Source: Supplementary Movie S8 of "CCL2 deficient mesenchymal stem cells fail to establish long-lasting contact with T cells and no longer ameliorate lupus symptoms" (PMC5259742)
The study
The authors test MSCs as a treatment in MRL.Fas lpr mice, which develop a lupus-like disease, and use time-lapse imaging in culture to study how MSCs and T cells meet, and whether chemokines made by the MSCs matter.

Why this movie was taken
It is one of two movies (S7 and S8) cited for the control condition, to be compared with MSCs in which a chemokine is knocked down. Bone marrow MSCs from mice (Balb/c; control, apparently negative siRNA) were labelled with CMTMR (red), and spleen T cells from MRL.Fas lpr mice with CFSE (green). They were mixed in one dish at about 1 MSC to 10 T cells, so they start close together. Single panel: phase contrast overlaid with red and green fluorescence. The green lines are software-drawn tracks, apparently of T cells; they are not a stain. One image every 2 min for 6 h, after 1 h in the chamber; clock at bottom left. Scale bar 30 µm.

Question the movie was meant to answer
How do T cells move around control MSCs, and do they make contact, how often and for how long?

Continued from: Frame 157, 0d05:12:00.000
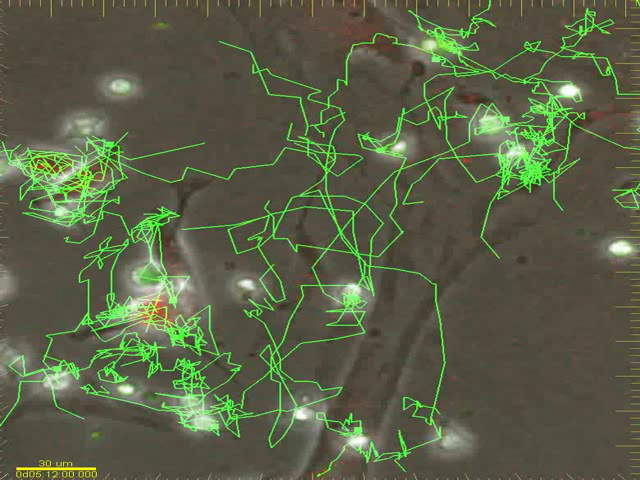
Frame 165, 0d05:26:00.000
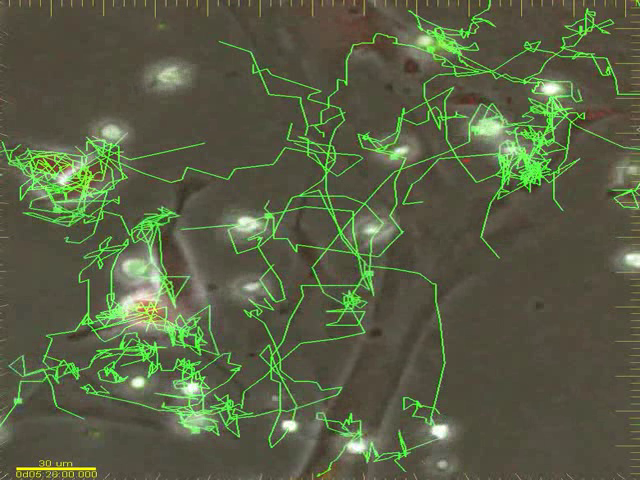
Most of the action is now T-cell turnover around the MSCs, with only one clear case of lasting retention. A T cell enters below the left MSC, crosses the spread MSC's upper process and continues without stopping, covering roughly 90 µm by 326 min and peaking near 12 µm/min. Amoeboid motility evidently carried it through this supposedly chemokine-rich zone without firm adhesion.

Above the left MSC, the recently detached T cell meets another near 318 min and then moves away, while its neighbour descends about 20 µm at around 2 µm/min to just above the upper inner edge. Replacement fits a local cue or chance. The lower-edge T cell is no longer distinct, so its contact is uncertain.

The long-retained T cell shifts only about 5 µm and apparently still abuts the spread MSC, whose body turns phase-bright again; likely contact is near 160 min. The newcomer at its lower outer margin leaves, so that arrival was transient. At upper right, the confined T cells stay together.

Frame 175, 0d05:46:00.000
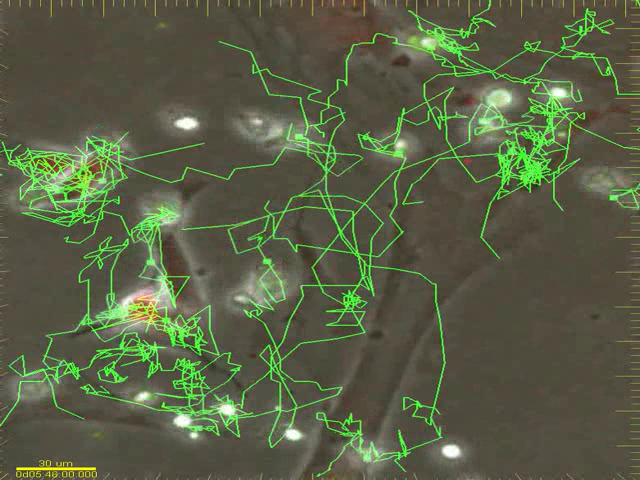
The long-retained T cell moves off the spread MSC's body and along its process. It stays just above the body until about 340 min, then crawls some 27 µm, near 4 to 5 µm/min, to the MSC's upper end, the same area where CFSE persisted earlier. It probably followed the MSC's process by releasing and renewing adhesion. If it is one cell and never detached, contact approaches three hours, but a gap cannot be excluded.

At the left MSC, the T cell just above elongates from about 334 min and rejoins the upper inner edge, so visits continue to recur.

Away from the MSC bodies, T cells also meet each other. A central T cell broadens, then moves about 30 µm to abut a nearly stationary neighbour, the compact, very bright cell that has barely moved since about 210 min. Two others overlap briefly near 340 min before one moves on. Such encounters make chance collision hard to separate from chemokine guidance. The upper-right group rearranges but stays local.

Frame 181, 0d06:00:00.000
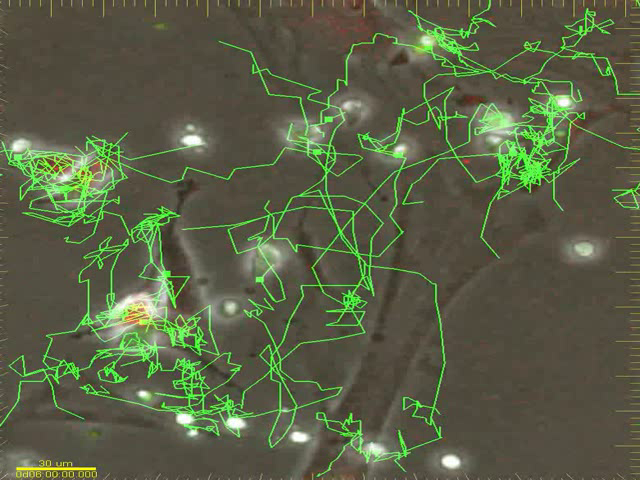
The long-retained T cell returns to the spread MSC's body, so its move to the upper end was a shuttle along its host rather than an escape. It stays at the upper end until about 352 min, is drawn out along the MSC's process by 354, and reaches the body's upper inner shoulder by 356. That is nearly 40 µm in 4 min, at 9 to 10 µm/min, as if adhesions were renewed while actin drove crawling. At 358 min CFSE lies along the body's inner side, and by 360 a broad, dim CFSE-labelled disc sits just beyond its lower edge, where none was clear at 352. The T cell has probably passed round or beneath the body, though a second cell is possible. If it is one cell, engagement slightly exceeds three hours; full detachment remains undemonstrated.

At the left MSC, a compact T cell appears at the upper outer edge by 360 min, emerging from over the MSC or newly arrived.

T cell–T cell contacts stay brief: the central pair parts after about 354 min, ending some 30 µm apart, and two upper-middle cells meet and separate. The upper-right group stays local. Control MSCs thus end with recurrent, selective, variable-length engagement; chemokine's role needs the knockdown comparison.

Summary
MSCs restrain T cells largely through soluble mediators such as nitric oxide and prostaglandin E2 (known from other work, PMC4020773), so chemokines and adhesion that keep T cells near could matter. Here T cells crawled by amoeboid movement, when moving commonly 2–6 µm/min with bursts above 10, and repeatedly met control MSCs. From about 26 min, T cells abutted and circulated around the rounded left MSC, leaving and being replaced; one approached over some 60 µm by 84–88 min. From about 108 min this MSC resolved into two CMTMR-labelled bodies, one already flat and one that flattened from about 138 min, yet visits recurred to 360 min.

One T cell apparently crossed from the left MSC to the spread MSC at 164–170 min, stayed at its upper end until 282 min, then shuttled along its process and body. If this is one cell, engagement lasted just over three hours. The MSC remodelled too: its CMTMR became concentrated by about 244 min, and its body then withdrew some 25 µm by about 290 min and rounded. Other T cells touched for minutes or passed untouched. An upper-right group stayed near CMTMR strips, while T cell–T cell pairs mostly separated within minutes. Some T cells became compact, very bright and almost immobile.

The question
The movie answers it partly. T cells do appear to contact control MSCs, moving over or around them more often than arresting. Contacts recur on both main MSC sites and range from minutes (spread MSC, about 226 min) through about 20 min (left MSC, 222–242 min) to probable retention for hours (spread MSC, 168–360 min). At the left MSC, T cells sit at or beside the surface in much of the recording, including 106, 236, 292 and 360 min, but individuals exchange. Exact frequency and duration are uncertain because tracks overlap, cells swap places and projection cannot prove membrane contact. Immobility alone is also weak evidence of retention, since some cells stall far from CMTMR-bright bodies, and the drawn tracks are selective: in the wider view of this dish (S7), they cluster near MSCs while most distant T cells are untracked. Chemokine attraction is not demonstrated: approaches occur alongside departures and passages, and there is no knockdown here.

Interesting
First, T cell signal at the spread MSC is broad, dim and phase-dark (168–258 min), then compact and bright (266 min), just as the MSC body begins to withdraw. T cells may crawl beneath MSCs, gaining close exposure to suppressive factors, and be uncovered when the MSC retracts. Confidence is moderate; confocal z-stacks with membrane dyes and integrin blockade would test it.

Second, the spread MSC's body starts withdrawing near 250 min, about half an hour before the T cell leaves the upper end and follows (282–288 min). The T cell's later movement therefore did not start the contraction, though its long contact could have; MSC movement may instead draw the T cell along. Confidence in the order is fairly high, in causation low. Imaging MSCs alone and with myosin inhibition would help.

Third, upper-right T cells stay clustered for hours although neighbours separate and some leave. Thin MSC processes may hold adhesive or chemokine niches, T cells may attract one another, or some members may be dying: compact bright cells and a shed particle appear there from about 230 min, and another T cell collapses at 154 min. Confidence in the clustering is high, in its cause low. Labelling MSC membrane, adding a viability dye, and comparing clusters after chemokine knockdown, receptor blockade and MSC-free culture would separate these.

